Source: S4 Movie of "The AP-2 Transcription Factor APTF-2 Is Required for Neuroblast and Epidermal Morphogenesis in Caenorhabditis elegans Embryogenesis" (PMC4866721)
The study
The authors examine what AP-2 family transcription factors do in C. elegans embryonic development, using mutants, gene knockdown, and time-lapse DIC and fluorescence microscopy.

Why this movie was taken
It is part of the test of one family member, aptf-4. The embryo is from a mother whose gonad was injected with aptf-4 double-stranded RNA (RNAi knockdown) at the L4 larval stage. It expresses HMR-1::GFP (E-cadherin), which marks cell-cell junctions; signal appears dark on a light background. Spinning disk confocal, imaging at 20°C. Single panel, one embryo, no control alongside. Filming starts when the dorsal epidermal cells lie in two rows. The paper's figures place anterior left and dorsal up; whether this holds throughout the movie is not stated. The printed clock runs from 0 to 402 min over 68 frames, about 6 min apart. Scale bar 10 µm.

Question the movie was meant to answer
How do the dorsal epidermal cells and the shape of the embryo behave over time after aptf-4 knockdown?

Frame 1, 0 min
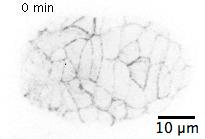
The embryo is about to reshape its skin, a single epithelial sheet whose cells are joined by apical junctions containing HMR-1/E-cadherin, coupled through catenins to actin. In normal embryos, two rows of dorsal epidermal cells become wedge-shaped, push their tips between opposite neighbours, and interdigitate into one row spanning the dorsal midline. Lateral (seam) and ventral cells flank them. The ventral cells then spread to enclose the embryo, and actomyosin contraction, mainly in seam cells, squeezes the ovoid into a worm, with the junctions carrying the force. Here the mother received aptf-4 double-stranded RNA, so the test is whether this AP-2 factor is needed for the dorsal cells to intercalate and for the body to elongate.

The embryo is still a plump ovoid, so elongation has not begun. HMR-1 already outlines a connected epithelium. Several cells in the anterior half are stretched across the body axis and packed side by side, while farther back short junctions between facing cells, and a cell tapering to a point, suggest rows still meeting or just starting to interdigitate. HMR-1 is uneven, strong on some edges and faint or punctate on others; this may reflect real junction differences or membranes leaving the focal plane. Without a control, none of this can yet be called a defect.

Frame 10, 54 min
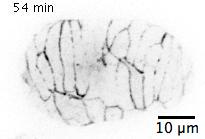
The dorsal epidermis is rearranging unevenly. Toward the anterior, cells have lengthened across the body into parallel strips, with HMR-1 junctions running almost the full visible width and ending on a strong lateral boundary, probably with the seam cells; this resembles successful interdigitation. Toward the posterior, a wedge-shaped cell points at the near flank; by 54 min that point has reached the lateral border and broadened into a blunt end, as an intercalating tip does on meeting the seam row. Its other end, however, still stops at a strong oblique junction against cells of the opposite side, so it does not span the dorsum. In a wild-type embryo filmed for the same study, nearly all dorsal cells span it by 24–36 min, with only a short, faint zigzag junction left at the posterior midline, so this longer barrier probably reflects faulty intercalation.

The mid-dorsal region differs. From about 24 min its boundaries break up, and by 54 min a widening area has few continuous junctions, with HMR-1 clumped at its posterior edge. The wild-type embryo shows the same loss and a similar clump at 42–72 min, so this is probably normal early fusion rather than junction failure. One interrupted anterior junction later looks more continuous, so not every gap is loss. The embryo remains ovoid, without clear elongation.

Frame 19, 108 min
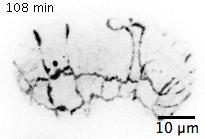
The dorsal epidermis is losing its internal partitions while its border with the lateral seam row holds, which favours cell fusion over general loss of adhesion. An anterior boundary shows this best: by 72 min it ends dorsally in a dense HMR-1 knob, and by 84–90 min it has shortened down to a clump at the seam border. In a wild-type embryo from the same study, dorsal boundaries likewise shorten to bars and disappear between about 60 and 96 min, and in other work this loss of junction marker accompanies hyp7 fusion (PMC5612239). Without a cytoplasmic-mixing marker, fusion here is still inferred.

Two anterior boundaries persist in pieces, but wild-type embryos also keep a pair there, so these may be permanent borders rather than failed fusions. The posterior differs. The wedge-shaped cell keeps both sides, narrows at its waist and still ends dorsally at a strong junction, beyond which a cell of the opposite side also stays outlined. Neither spans the dorsum or has clearly fused, so intercalation probably failed here.

The seam cells now form a connected row, their dorsal border more continuous and sitting more dorsally, partly perhaps because the embryo rolled. The ventral outline has become concave and the body has lengthened from about 49 to 53 µm since 54 min, so elongation is starting. The wild-type embryo had already swung its tail ventrally by 84 min.

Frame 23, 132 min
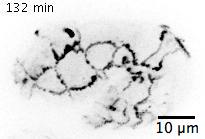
The body is now bending faster than it is lengthening. The tail swings ventrally, mostly between 114 and 126 min, and by 132 min lies beneath the trunk, its frayed HMR-1 edges pointing toward the head. The mid-body seam cells become rounder and arch dorsally. That is not a defect in itself: in a wild-type embryo from the same study the mid-body seam cells are also round and arched while the tail folds, at about 84–108 min, and only later become long and shallow as contraction narrows the body. What differs is the timing, about half an hour later here, and the kink behind these cells, where the seam row crowds and HMR-1 gathers in clumps. Posture or body rolling could produce that crowding, so weak force transmission cannot be inferred from it.

The posterior wedge-shaped cell sits on the outer side of this bend. It tilts tailward, its waist widens and its dorsal-end junction persists, so it is probably being stretched rather than intercalating.

Anteriorly, the two remaining dorsal junction bars show only as dots or faint threads, while a detached HMR-1 clump lies farther from the seam border and looks elongated. This could be further loss, but the body is turning as the tail folds, so bars tipped out of view would look the same. Seam-to-seam contacts largely hold.

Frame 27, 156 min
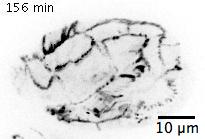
The embryo is now elongating, and has probably begun to twitch. By 156 min the mid-body and posterior seam cells form long, shallow strips around the dorsal curve, and tail junctions extend forward beneath the trunk. That is the shape change expected when seam contraction narrows the body. The kinked seam row opens mainly between 144 and 150 min, so much of its crowding was posture.

A large anterior seam cell flattens by 144 min, rounds up at 150 and flattens again. Reversals this fast suggest early muscle contractions bending or rolling the body; in normal embryos these begin at about 1.7–1.8-fold (PMC11189629). The comb-like edges fit motion during acquisition.

Two anterior dorsal junctions reappear as substantial bars at 138–144 min, so they had only turned out of view. A wild-type embryo also keeps such a pair of bars, so they are probably lasting borders between epidermal territories. At 156 min HMR-1 lies in splayed tufts along the seam border, probably because the dorsal side has turned edge-on or moved during acquisition. The posterior wedge-shaped cell, with the small outlined cell at its dorsal end, stays separately outlined through 150 min and is partly visible at 156.

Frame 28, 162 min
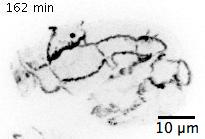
The embryo has rolled and refolded within six minutes, too fast for growth and in keeping with muscle twitching. The large anterior seam cell now looks both longer and deeper, so it has probably turned to face the objective; contraction-driven elongation should make it shallower. The seam row folds again behind the mid-body, where HMR-1 bunches, and most tail junctions leave the focal plane. On the outside of this fold the posterior wedge-shaped cell comes back into view as a broad box with the small outlined cell still attached at its dorsal end, so both remain separate. No clear net elongation can be read here.

Seam-to-seam junctions hold through this bending. The splayed HMR-1 tufts over the anterior seam cell are now largely a thick ridge along its dorsal border, with a round clump lying free beyond it and upright junctions at both ends, the anterior one stronger. The ridge lies where an internal dorsal boundary had earlier shortened to a clump, so it may include HMR-1 left by that fusion. In a wild-type embryo from the same study the dorsal seam border also becomes very thick as elongation begins, so the ridge need not mean failed adhesion.

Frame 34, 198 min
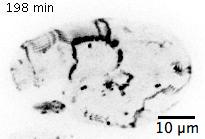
The embryo keeps elongating, then rolls abruptly and brings its dorsal skin into view. By 174–180 min the mid-body seam cells are long and shallow again, recovering from the last fold as expected if seam contraction continues and the kinks come from muscle twitching. The posterior wedge-shaped cell is still outlined at the tail bend through 186 min, so it has neither fused nor spanned the dorsum. Between 186 and 192 min the seam row disappears from view in one step, so its loss is a roll, not junction breakdown.

The exposed anterior territory, probably dorsal, has almost no internal junctions and is bounded by two strong transverse HMR-1 junctions about 11 µm apart. The bars that rose from the ridge before the roll were 10–12 µm apart, so these are probably the same pair. A wild-type embryo keeps similar bars after its other dorsal junctions have gone, so the pattern fits normal, local fusion. The thick lateral ridge at 198 min may be the matching seam border on the opposite flank.

Behind this territory, a small outlined cell amid HMR-1 clumps has probably stayed unfused. It lies within about 8 µm of the posterior crosswise junction, whereas the wedge-shaped cell was about 20 µm away at 186 min, so it is probably a different cell.

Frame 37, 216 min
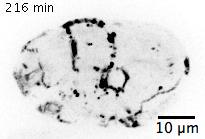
The embryo is shifting and rolling without clear net elongation, while HMR-1 around the large dorsal territory becomes more discontinuous. Its anterior crosswise junction buckles at 204 min and is straight again by 210, a quick reversal that fits muscle twitching and shows the junction survives being deformed. The lateral ridge moves to the body's edge, and the small outlined cell beyond it folds and leaves view, probably through rolling.

The posterior border behaves differently: its thick bars give way to a clump and a chain of dots that persists at 210 and 216 min. Late fusion across this border, junction breakdown or cadherin clustering in slack membrane could each explain it; tilt may add to the gaps. I called both crosswise junctions strong, but only the anterior one still is.

The small cell behind this territory stays outlined throughout and ends rounder, in a nearly closed HMR-1 ring with a dense anterior clump. That strengthens the case for a separate, unfused cell, though failed intercalation remains a guess.

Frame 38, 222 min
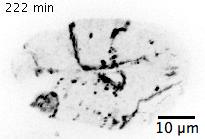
The embryo has probably rolled again, and this turn shows how the dorsal territory is bounded. The far-side ridge has gone over the body's edge, while a long HMR-1 border now runs from the foot of the anterior crosswise junction, past the posterior border and on tailward. About 18 µm of continuous junction is unlikely to have assembled in six minutes, so it was probably out of focus before; it may be the dorsal-seam border.

The small outlined cell now lies on the far side of this line, so I should correct "behind this territory": it sits beside it, outside the dorsal sheet, and may be a seam or displaced epidermal cell. Its ring has flattened and opened dorsally, perhaps because tissue moved relative to it.

The anterior crosswise junction stays continuous, but the posterior one remains dots in its middle despite the new viewing angle. Tilt therefore explains those gaps less well, leaving late fusion, breakdown or clustering.

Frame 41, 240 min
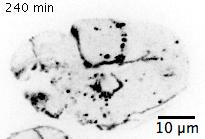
The embryo keeps twitching without visibly lengthening. By 228 min it has rolled so that the far-side ridge returns and the long dorsal-seam border leaves view; by 234 min both changes have reversed, confirming that this border was hidden rather than newly built. A wild-type embryo filmed for the same study is already a long, thin worm coiled several times in its shell at 204–240 min, whereas this one is still thick and folded, so elongation has slowed or stalled well short of normal.

HMR-1 in the posterior crosswise junction stays in separate pieces through opposite rolls, so tilt explains its gaps less well. Cadherin may have clustered there as adhesion or its actin support weakened, or as the membranes fused; HMR-1 alone cannot separate these. The anterior junction still spans the territory, but becomes thin between dense ends; it may be starting to redistribute HMR-1 too, although tilt could contribute.

The small cell closes, flattens and rounds again as the body turns, so I overread its flattening at 222 min as tissue movement. Its persistent outline still suggests a separate cell.

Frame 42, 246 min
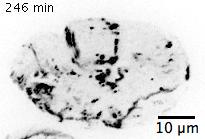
The embryo is probably twitching again, bending and rolling without lengthening. Both crosswise junctions shift about 2 µm anteriorly with their spacing nearly unchanged, so the dorsal territory is carried along rather than stretched. HMR-1 along the far flank moves inward from the body's edge and now shows as a longer, bent border toward the tail, while the dorsal-seam border fades anteriorly and tailward. Because that border has vanished and returned before, this is more likely a roll than breakdown.

The anterior junction appears as parallel HMR-1 streaks; motion during acquisition could double it, though membrane folding remains possible. In the posterior junction, beads give way to short bars: HMR-1 is still fragmented, but the beads need not be fixed aggregates.

The small cell narrows and crumples toward the dorsal border, its outline open dorsally. That fits squeezing or tilting during a twitch; neither fusion nor shrinkage can be concluded unless it fails to reopen.

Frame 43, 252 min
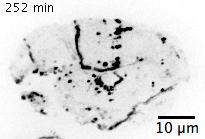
The embryo has probably relaxed or rolled back from the last twitch, and its anterior dorsal junctions come through intact. The parallel HMR-1 streaks resolve into one smooth, continuous anterior junction, so the doubling was transient, and my suggestion at 240 min that this junction was beginning to redistribute cadherin is weakened. It now joins a strong dorsal-seam border, with one small gap, confirming that this border had only left view.

The posterior junction, seen in the same roll, breaks into separate paired spots. Its HMR-1 is therefore locally disorganised, although late fusion and adhesion failure remain indistinguishable.

The small cell reopens as a rounded outline beside the border, so its crumpling was reversible deformation, not fusion or loss. A round HMR-1 clump and its smaller neighbour keep their places inside the territory's posterior corner as the tissue moves, suggesting stable cadherin aggregates, perhaps junction remnants. The body has not visibly lengthened.

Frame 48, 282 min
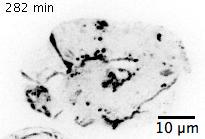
A gap opens at the anterior corner of the dorsal territory's outline while the body still fails to lengthen. HMR-1 thins between the foot of the anterior crosswise junction and the dorsal-seam border from 258 min, and by 276–282 min a gap separates a dense wedge at that foot from a thick bar of border that has shifted dorsally. The stretch between may have lost HMR-1, but a slack border that folds or sinks out of focus as the embryo twitches would look the same, so lasting breakage cannot be concluded from these frames.

The abrupt forward tilt of the anterior junction at 282 min coincides with a head turn, so it is probably posture. The posterior junction has simplified from paired spots to a single central dot by 270 min, with one or two dots seen afterwards between end clumps; this fits cadherin clustering, without distinguishing fusion from adhesion failure. The small cell crumples at 264, reopens by 270 and crumples again at 282 min, so it remains deformable and separate.

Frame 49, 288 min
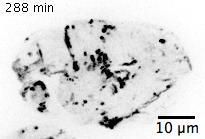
The embryo has probably twitched again, and this time the epidermis buckles lengthwise instead of moving as a unit. The anterior crosswise junction swings upright and moves tailward as the head turns back, confirming that its earlier tilt was posture. Its dorsal end comes about 3 µm closer to the posterior junction. Meanwhile, the thick bar of dorsal-seam border folds into a packed column of short HMR-1 pieces reaching the small cell, whose outline can no longer be separated from it.

Body-wall muscle shortening beneath a slack border could pleat it this way, although motion during acquisition may add to the splintered look. Slackness of this kind could also account for the gap seen at the border's anterior corner at 282 min.

The anterior junction's foot is now a block joined to the rest by only a faint neck, so HMR-1 there may be coalescing. By contrast, a border along the folded-back body stays largely continuous, so cadherin disruption is local. The embryo shows no net elongation.

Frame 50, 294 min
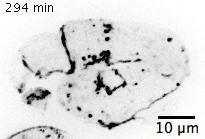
The embryo has probably relaxed from the last twitch, and its buckled epidermis springs back. The two crosswise junctions move about 2 µm apart again dorsally, and the packed HMR-1 column opens into a bar of dorsal-seam border, a thin border continuing tailward, and the separately outlined small cell. Reversible pleating therefore explains most of that column, and the small cell was folded rather than lost. Its head-facing edge remains a ragged clump, so its junction is still uneven.

The anterior junction is continuous again down to its foot, which bends into the thin border toward the head; I should withdraw the suggestion that HMR-1 was coalescing into a detached block there.

The roughly 3 µm gap between this foot and the seam-border bar is still open. It could be a stretch low in HMR-1 or one lying out of focus; one relaxed view cannot tell which. The posterior junction likewise keeps its isolated central dot between end clumps. The body gains no visible length.

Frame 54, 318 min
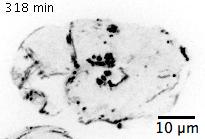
The embryo keeps twitching without visible lengthening, and between movements its dorsal-seam border proves more complete than it looked. By 300 min a faint HMR-1 line bridges the gap at the foot of the anterior crosswise junction, and by 306 min the border runs on into the thick bar, so the junction there is thin or was out of focus rather than lost. The line is missing again at 318 min, along with the tailward border, as the head turns, so rolling is the likelier cause.

The posterior crosswise junction also looks briefly more connected at 300 min, then breaks into a short chain of round dots at 306–312 min and ends as a compact dorsal clump with tiny dots, still consistent with cadherin clustering. At 318 min round HMR-1 blobs replace the small cell's head-facing edge and thicken the bar. Cadherin may be coalescing as adhesion or actin support weakens, but folding could do this too. The anterior junction bends, recovers and persists, though more patchily.

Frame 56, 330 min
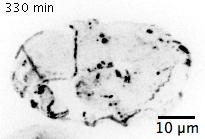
The embryo relaxes and then twitches again, without net lengthening. At 324 min the dorsal-seam border runs almost unbroken from the head past the foot of the anterior crosswise junction and on tailward, and the small cell reopens as a polygon with a solid head-facing edge. The round blobs I suggested might be cadherin coalescing on that edge at 318 min were therefore probably mostly folding.

Relaxation also resolves the thickened bar into a border with a row of separate HMR-1 beads along its dorsal side. They could be cadherin left from dorsal junctions, aggregated or internalised. Beading alone is not abnormal: in a wild-type embryo from the same study HMR-1 along the seam borders also becomes beaded from about 270 min.

By 330 min the head has turned back and the anterior junction has straightened, still mostly continuous. The border and small cell now show only as fragments; because both have recovered repeatedly, this is more likely posture than breakdown. The posterior junction is different: its dorsal clump becomes two blobs, with no clear dots left between them and the seam border, consistent with late fusion or lost adhesion.

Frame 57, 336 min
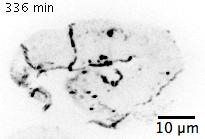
The embryo has probably relaxed from the last twitch, and its dorsal-seam border returns within six minutes. HMR-1 again runs thinly from the head to the foot of the anterior crosswise junction and just beyond, then, past a short faint stretch, continues tailward as a thick bar. That supports posture rather than breakdown for its fragmentation at 330 min. The border now sits slightly more dorsally, and the anterior junction, straight before, bends near its foot with a thin neck above a dense end. It is probably being buckled as the tissue shifts; similar bends have recovered before.

The small cell reopens as a cup of HMR-1, its dorsal side missing, so it remains separate but unevenly outlined. The beads dorsal to the bar also persist, favouring stable cadherin aggregates over folds.

The posterior junction's two dorsal blobs now appear as one, through merging or overlap, and nothing clear links it to the seam border. Late fusion or lost adhesion still fit. The body has not visibly lengthened.

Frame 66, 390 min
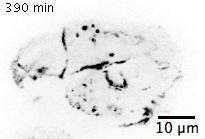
The embryo is still alive and twitching but not lengthening, while HMR-1 fades across its epidermis: by 378–390 min the junction signal is about half what it was at 270–290 min. Bleaching, focus or real loss of cadherin could each contribute, and fading makes every thin stretch look more broken. HMR-1 edges splay into comb-like streaks at 360, 366 and 384 min, as expected if muscle contraction moves them during acquisition.

The posterior junction's dorsal clump shows as one lobed mass, then two or three pieces, as a single mass again at 378 min, and as about five round dots spread over several micrometres at 390. Because the count goes down as well as up, and separate dots were already visible at 306–312 min, turning and overlap probably explain much of the change; the single blob of 336 min was therefore probably overlap too. Aggregates, vesicles or remnants of a fused border would all fit. The anterior junction is continuous but very thin at 372 min, then has a gap above its foot at both 384 and 390 min, where the thin neck was. HMR-1 is probably depleted there, although fading and tilt could contribute.

The small cell reopens as a large ring whose sides meet the thick dorsal-seam bar. The bar may therefore be its dorsal edge, making "missing" too strong, and the cell clearly remains unfused.

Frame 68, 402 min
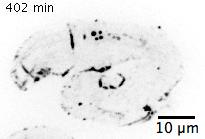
The embryo ends the movie moving but still folded at roughly its earlier length, with its HMR-1 signal well below the mid-movie level and a persistent break in its anterior crosswise junction. HMR-1 stays in a dorsal bar and a separate slanting foot, with only background signal between them, and the gap outlasts a roll that briefly brings far-flank junctions back to the body's edge. Tilt alone is therefore less likely. The bar and foot stay dense while the neck empties, so HMR-1 has probably been lost or redistributed locally, on top of the general fading; whether adhesion failed or the membranes fused is not reported.

The posterior junction's five HMR-1 dots keep their number and relative sizes as four draw together, so they behave as discrete bodies, aggregates or large vesicles, carried by moving tissue rather than scattering further. The small cell forms a nearly closed ring, then opens dorsally, apart from the thick bar, which weakens my suggestion that the bar is its dorsal edge.

Overall, elongation began but stalled. A wild-type embryo filmed for the same study has by now left its eggshell as a long worm, so the arrest here is clear; it fits an aptf-4 requirement, though one knocked-down embryo cannot establish it.

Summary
The embryonic epidermis is a sheet joined by HMR-1/E-cadherin junctions. Normally its dorsal cells interdigitate and mostly fuse, while seam-cell contraction, resisted by circumferential actin and later aided by muscle, lengthens the body. At 0 min this embryo was a plump ovoid with a connected epithelium. By 54 min anterior dorsal cells formed transverse strips, but a posterior wedge-shaped cell still ended against cells of the opposite side. Mid-dorsal junctions broke up from 24 min, and more internal dorsal junctions disappeared by 108 min while the seam border held. A wild-type embryo in a companion movie loses them in much the same way, so this is probably fusion. Elongation began near 108 min, and by 156 min seam cells had become long and shallow. Rapid reversals from 144–162 min indicate muscle twitching. The wedge-shaped cell stayed outlined at the tail bend until 186 min. A roll at 192 min then changed the view, and the folded body gained no clear length through 402 min. The posterior crosswise junction fragmented into beads and round dots; the anterior one survived repeated bending, but was broken near its foot from 384 min, as HMR-1 signal faded across the embryo.

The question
The movie largely answers it for this embryo. Dorsal cells behaved unevenly: the anterior ones looked largely interdigitated, while the wedge-shaped cell and an outlined opposite neighbour did not span the dorsum. In the wild-type companion nearly all dorsal cells did by 24–36 min. Elongation started about half an hour later than in wild type (the tail swung ventrally at 114–126 min, against about 84) and stalled: this embryo was still thick and folded at 204–402 min, when wild type was coiled several times and then left the shell. Much else was not distinctive: wild type also loses mid-dorsal junctions, keeps a pair of anterior crosswise bars, rounds its mid-body seam cells during folding and later beads its HMR-1. The findings fit aptf-4 supporting dorsal intercalation and elongation. One RNAi embryo, with no measure of knockdown, cannot establish the cause. The seam row seen until 186 min never returned clearly to view, so the side exposed later is inferred.

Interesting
First, the posterior junction's HMR-1 went from beads (240 min) to five discrete round dots (390–402 min). They could be cadherin aggregates left by disassembly or fusion, or internalised vesicles. I am fairly confident of the clustering, not of its cause; wild-type seam borders also bead late, though their crosswise bars stay solid longer. Membrane and endosome markers, photobleaching and a cytoplasmic-mixing reporter would separate uptake, aggregation and fusion.

Second, twitching continued without lengthening. In other work, muscle tension transmitted through hemidesmosomes drives later elongation (PMC6514414), and failed intercalation disturbs the dorsal circumferential actin (PMC7151205), so the epidermis here may fail to convert that tension. I am confident of the mismatch; the mechanism is a guess. Imaging actin, hemidesmosomes and muscle together, with epidermis-specific rescue, would test it.

Third, a small cell beside the dorsal-seam border crumpled and reopened repeatedly (246–402 min). It is very probably unfused, and is probably not the wedge-shaped cell, which lay farther toward the tail. It could be a seam cell, which normally stays unfused, or a dorsal cell excluded during intercalation. A seam-fate marker and lineage tracing, compared with wild type, would decide.

